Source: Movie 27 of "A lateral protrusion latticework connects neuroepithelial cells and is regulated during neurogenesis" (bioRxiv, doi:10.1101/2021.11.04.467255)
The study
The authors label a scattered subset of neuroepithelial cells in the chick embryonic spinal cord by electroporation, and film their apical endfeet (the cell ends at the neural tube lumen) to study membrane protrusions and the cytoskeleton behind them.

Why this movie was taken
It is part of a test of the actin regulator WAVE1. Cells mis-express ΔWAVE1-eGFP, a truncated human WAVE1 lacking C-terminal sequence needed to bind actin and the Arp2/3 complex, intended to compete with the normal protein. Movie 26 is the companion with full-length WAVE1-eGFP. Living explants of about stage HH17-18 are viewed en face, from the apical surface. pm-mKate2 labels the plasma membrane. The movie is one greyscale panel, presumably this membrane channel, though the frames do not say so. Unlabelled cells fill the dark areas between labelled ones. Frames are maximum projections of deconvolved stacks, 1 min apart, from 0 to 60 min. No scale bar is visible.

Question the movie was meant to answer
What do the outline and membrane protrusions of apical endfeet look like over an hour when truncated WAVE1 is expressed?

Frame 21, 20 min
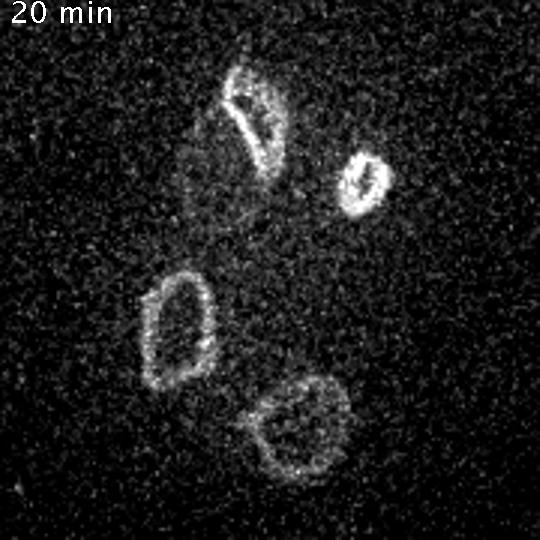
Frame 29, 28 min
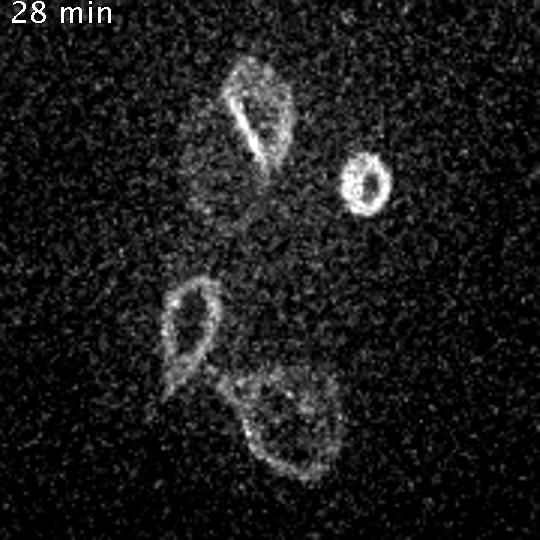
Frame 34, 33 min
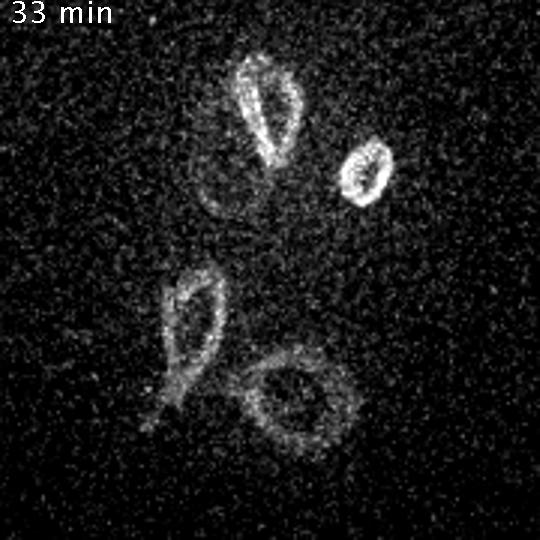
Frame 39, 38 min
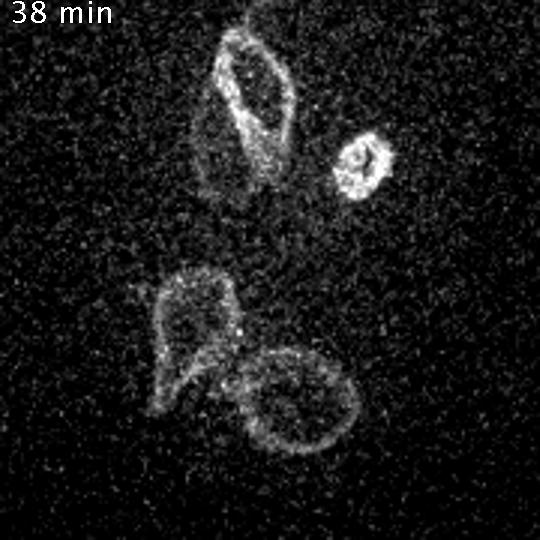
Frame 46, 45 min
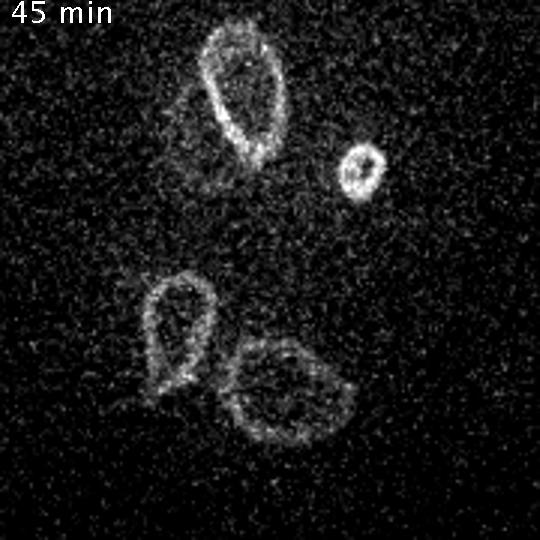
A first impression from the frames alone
The tail tip stays almost fixed while the endfoot shrinks, swells and caves in around it. Seen: comparing sampled frames by eye, the far end of the tail stays within a fraction of an endfoot width from about 22 to 45 min, then drifts slightly. Over the same time the oval narrows to a teardrop, reopens at 37-38 min and narrows again. The tail looks long when the body is drawn back and short when the body is broad. The first tip lies only a little beyond the corner seen at 20 min. Inference: the tip may be anchored, for example at a multicellular vertex or as a retraction fibre, with the body moving relative to it. This is simpler than repeated filopodial growth and would mean that counts of 'protrusions' partly measure endfoot retraction. The extension to a knobbed strand at 27 min is the main evidence for true outgrowth.

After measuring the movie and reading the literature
The "fixed" tail tip of an endfoot moves
A thin tail on one cell of the embryonic spinal cord looked pinned in place for half an hour, but minute-by-minute tracking shows its tip reaching out on two separate occasions and withdrawing in between, with one stretch of about seven to ten minutes when it may have stayed put.

First, what cannot be tested: whether the tail is attached to anything. That needs a junction or actin label, or cutting the tail, and this movie has one membrane channel. All counts here concern one tail on one cell.

The question was whether that tail is held at its tip while the cell end shrinks and swells around it. If so, some counted 'protrusions' would be traces of withdrawal and not outgrowth.

The tail exists and returns at the same corner for about 25 minutes, but its tip is not fixed. It makes two separate far excursions. The first, in frame 22, appears within one minute, 34-37 px beyond the corner. The second begins at frame 28 with a move of 35-43 px at every threshold, about half the body's width. Between them the far site is at tail-free level when frames are averaged. A third extension at frame 37 is uncertain. Tip scatter is 13-15 px, more than the tail base (9) or body centre (6), and registration does not reduce it. A planted tail with a fixed tip gave only 5-7 px. After registration the tip still carries 57-72% of length variation.

Several measurements go the other way. The base follows body width (rho 0.69), so body shape contributes up to 43% of the length change. In frames 28-34 the tip is nearly as steady as the fixed control (7.5 px), and a lenient test sees signal at the far site in all of 28-37, and weakly in 25, 27 and 49; a stricter one keeps 22, 28, 30-35 and 37. A path test finds some signal in most frames, partly from the stub. Tip error reaches about 20 px in some frames, so small retractions prove little alone. A brief attachment in one episode therefore remains possible.

In other movies, 0 of 2 tracked protrusions has a fixed tip: the tip carries 78-95% of length variation with full-length WAVE1 and 87-103% in a control, with imperfect base placement. Movie 23 was only looked at.

The best explanation is repeated extension and withdrawal from a persistent corner. The authors already say 'some transient filopodia were observed, Movie 27', and plot extension and retraction, and filopodia per hour, in normal cells. Figures 7, 8 and S4, which concern truncated WAVE1, show no anchored tail. Fly filopodia behave similarly.

Verdict: a real tail, a mistaken description of its tip, an ordinary explanation.

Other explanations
(1) Anchored throughout 22-45 min, at a vertex or as a retraction fibre: for, base-width correlation and persistent site; against, tip scatter 2-3 times the fixed control and empty distal site in averages of 24-27 and 38-44. 0.03. (2) Brief attachment of 7-10 min within frames 28-37 on top of extension: for; against, tip still carries 0.58-0.75 of length variance there, and strict detection drops frames 29 and 36. 0.12, compatible with the main explanation. (3) Detection flicker of a faint strand: for, bleaching, errors up to about 20 px, path test; against, averaging reveals no hidden strand. 0.06. (4) Drift: registration leaves the result unchanged. Under 0.02.

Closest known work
Nearest: PMC8995095 (opened, keyword passages), the published source: same movie, same transient filopodia; it does not separate tip and base motion. PMC3104346 (opened, keyword passages): fly notum filopodia extending and retracting, mean lifetime about 500 s; same kind of behaviour, but basal and another tissue. PMC6894751 (not opened, abstract): vertex adhesion molecule Sidekick, relevant only to the unsupported anchor idea. Left as new: only a tip/base decomposition for one tail, a measurement detail and not a new phenomenon.

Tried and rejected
First segmentation merged halos. Automatic tip and hand tip differ clearly in some frames (for example 32, 34, 46), so both are reported. Path test contaminated by the stub near the base. First tracking of Movies 26 and 6 put the base part-way along the protrusion, so its base shares, including 0.42-0.53 tip share in Movie 26, were discarded and rerun with larger openings. A tail-free null using frames 1-13 was invalid because the body itself entered the box, corrected in a check. My earlier wording of three or four outgrowths is narrowed to two separate excursions. No physical scale, so no speeds in micrometres.

